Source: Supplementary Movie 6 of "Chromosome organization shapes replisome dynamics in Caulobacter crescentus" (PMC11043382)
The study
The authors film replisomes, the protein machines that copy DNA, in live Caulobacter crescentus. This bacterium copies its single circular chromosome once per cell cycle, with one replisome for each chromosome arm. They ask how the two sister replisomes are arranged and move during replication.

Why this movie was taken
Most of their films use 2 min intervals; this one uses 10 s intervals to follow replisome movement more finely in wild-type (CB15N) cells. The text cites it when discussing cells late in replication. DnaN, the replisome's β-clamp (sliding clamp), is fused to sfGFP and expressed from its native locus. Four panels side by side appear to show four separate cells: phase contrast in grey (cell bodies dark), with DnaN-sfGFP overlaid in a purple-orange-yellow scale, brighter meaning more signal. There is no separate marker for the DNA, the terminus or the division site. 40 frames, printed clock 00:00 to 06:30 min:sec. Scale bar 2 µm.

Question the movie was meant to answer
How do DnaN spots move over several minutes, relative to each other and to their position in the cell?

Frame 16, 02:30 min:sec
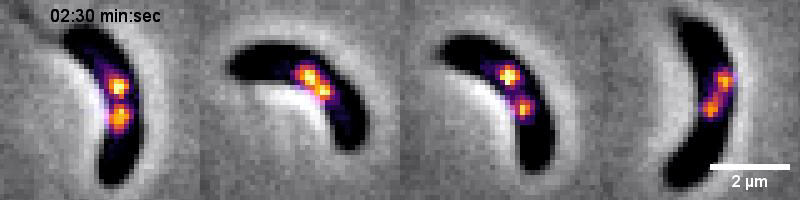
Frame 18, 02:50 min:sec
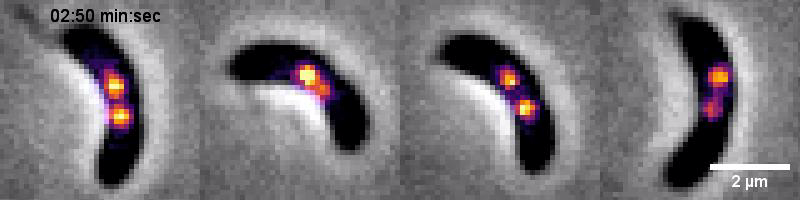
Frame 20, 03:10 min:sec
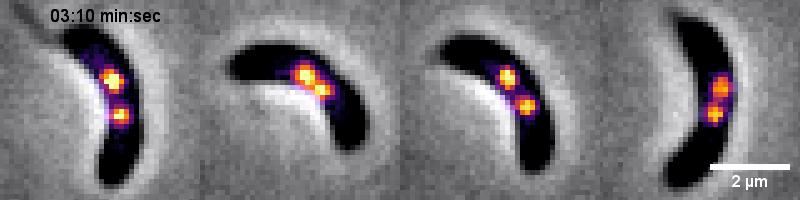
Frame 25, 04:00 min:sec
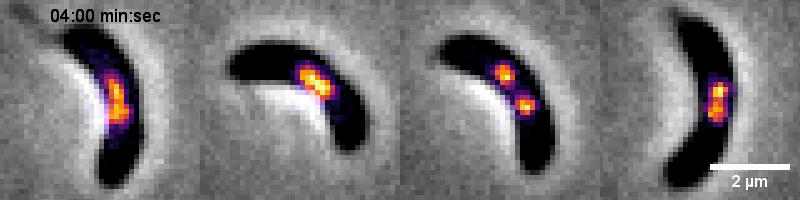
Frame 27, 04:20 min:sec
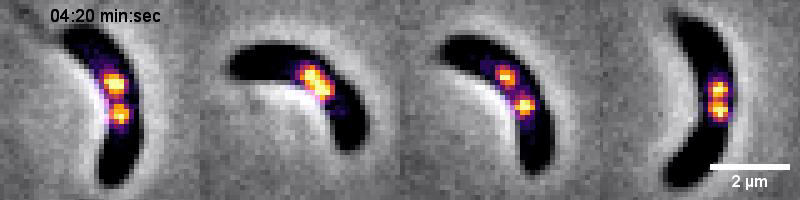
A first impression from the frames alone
A third clamp cluster persists beside one replisome for about two minutes. Seen: a weak lobe is present from about frame 14, distinct in frame 19 and clearest in frames 23–24, where three maxima lie in a row. It stays roughly in place while the neighbouring focus moves, and is faint by frame 27. Inference: clamps left on copied DNA are the simplest reading. Alternatives are a post-replicative gap or repair patch, a lagging-strand segment with delayed unloading, or a replisome that briefly lost part of its clamp pool. A third active fork is unlikely because Caulobacter replicates once per cycle. None of the other cells shows an equally clear lobe.

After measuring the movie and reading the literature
A small clamp cluster lingers beside one replisome
In one of four filmed bacteria, a weak extra patch of the DNA-copying clamp sat about a third of a micrometre to one side of a replication machine for roughly two minutes; what it is made of, and why it is there, was not tested.

What the lobe is could not be tested: this movie has one marker and no DNA label, and the other movies are too slow. One part of the first reading, that the lobe stays put while its neighbour moves, was tested and is not supported: the two positions correlate at about 0.7, partly through the fit.

As Caulobacter finishes copying its chromosome, its two replisomes often separate into two clamp (DnaN) spots. In the leftmost cell a weaker lobe appears on the stalked-pole side of one spot. That much is real, in 1 of 4 cells and 1 of 8 foci. A third fitted spot is strongly favoured in ten frames between 14 and 26, 3.1 px away (0.32-0.39 um) and 0.44 as bright as the focus. At one preset offset outward from every focus, this focus has significant excess in 11 frames within 12-26; the other seven have 0-3 each. Simulated pairs of spots almost never mimic it and drift is at most 0.2 px.

Several measurements limit this. Third components also win in eight frames of cell 4 and two of cell 3, mostly between the foci, and signal between foci occurs in all four cells, so DnaN often departs from two ideal spots. The lobe is mostly a shoulder, barely a separate maximum in frames 23-24. Haze lay there beforehand, and the apparent end at frame 27 coincides with the focus returning.

The simplest reading, inferred and not shown, is clamps awaiting removal from new DNA. The paper explains dim early DnaN signal this way, and E. coli clamps take about 195 s to unload. The correlated movement favours instead a stretched part of the same replisome. A repair patch resembles what damaged, non-replicating Caulobacter shows, but no damage was applied.

The nearest known work is the source paper itself; what is left as new is a single lobe beside one of two similar foci. Its text does not describe it, and Figs 2 and 5 do not mark it. Legends show that cells with more than two foci were counted, and Supp. Fig. 23 has matching montages, but these images could not be opened. Searches in the 2 min movies were unreliable.

Verdict: a sound but single observation of a probably known behaviour. DnaN with SSB at 10 s for several minutes in late-split cells would decide.

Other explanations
1. The replisome's own clamp-loaded DNA stretched into a shoulder, about 26%. For: positions correlate; the focus is smeared in frames 25-26. Against: one-sided in all 11 significant frames. Untested: polymerase or SSB in the lobe.
2. Post-replicative gap or repair patch with reloaded clamps, about 8%. For: damaged, non-replicating Caulobacter loads SSB, HolB, DnaN and polymerase at gaps. Against: no damage applied. Untested: SSB.
3. Blur, clipping, drift or non-Gaussian spot shape, about 7%. Against: simulation, same-cell control focus, drift at most 0.2 px. For: third components also win in cells 3 and 4, so the simulated null is cleaner than real images; a measured point-spread function was not available.
4. A further fork, or a focus holding two forks, about 4%. Against: one replication round per cycle and two bright foci already present. Not tested.

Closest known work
Nearest: PMC11043382 (source, opened). Same: strain, protein, dim DnaN remnant attributed to residual clamps. Differs: theirs is early and farther from the bright focus. Left as new: one compact lobe about 0.35 um from one of two similar foci, in one cell.
PMC4284645 (opened, passages): E. coli clamps accumulate on DNA behind the fork, 195 +/- 58 s to unload; same timescale, no separate satellite in the passages read.
PMC5293282 (opened, passages): B. subtilis and E. coli DnaN foci split transiently and re-merge, read as sister forks; no third satellite in those passages.
PMC8102061 (opened, passages): Caulobacter DnaN loads at repair gaps after damage in non-replicating cells; differs in damage and absence of replication.
PMC10287930 and PMC8034640: search listing only, not opened.

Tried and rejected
- Lobe fixed while focus moves: tested, not supported.
- Third component unique to cell 1: rejected by BIC (cells 3 and 4 also have some); only the outward, persistent position is unique.
- Blur tail or clipping: simulated, almost never at this site.
- Drift: at most 0.2 px.
- Clean on/off time course at the site: weak, because of haze and the returning focus.
- Signal exchange between lobe and focus: amplitude r only -0.27.
- Repeat search in Movies 1 and 4: first segmentation missed most cells, second dominated by diffuse or touching cells; not used as evidence.
- Two scripts gave no output and were replaced.

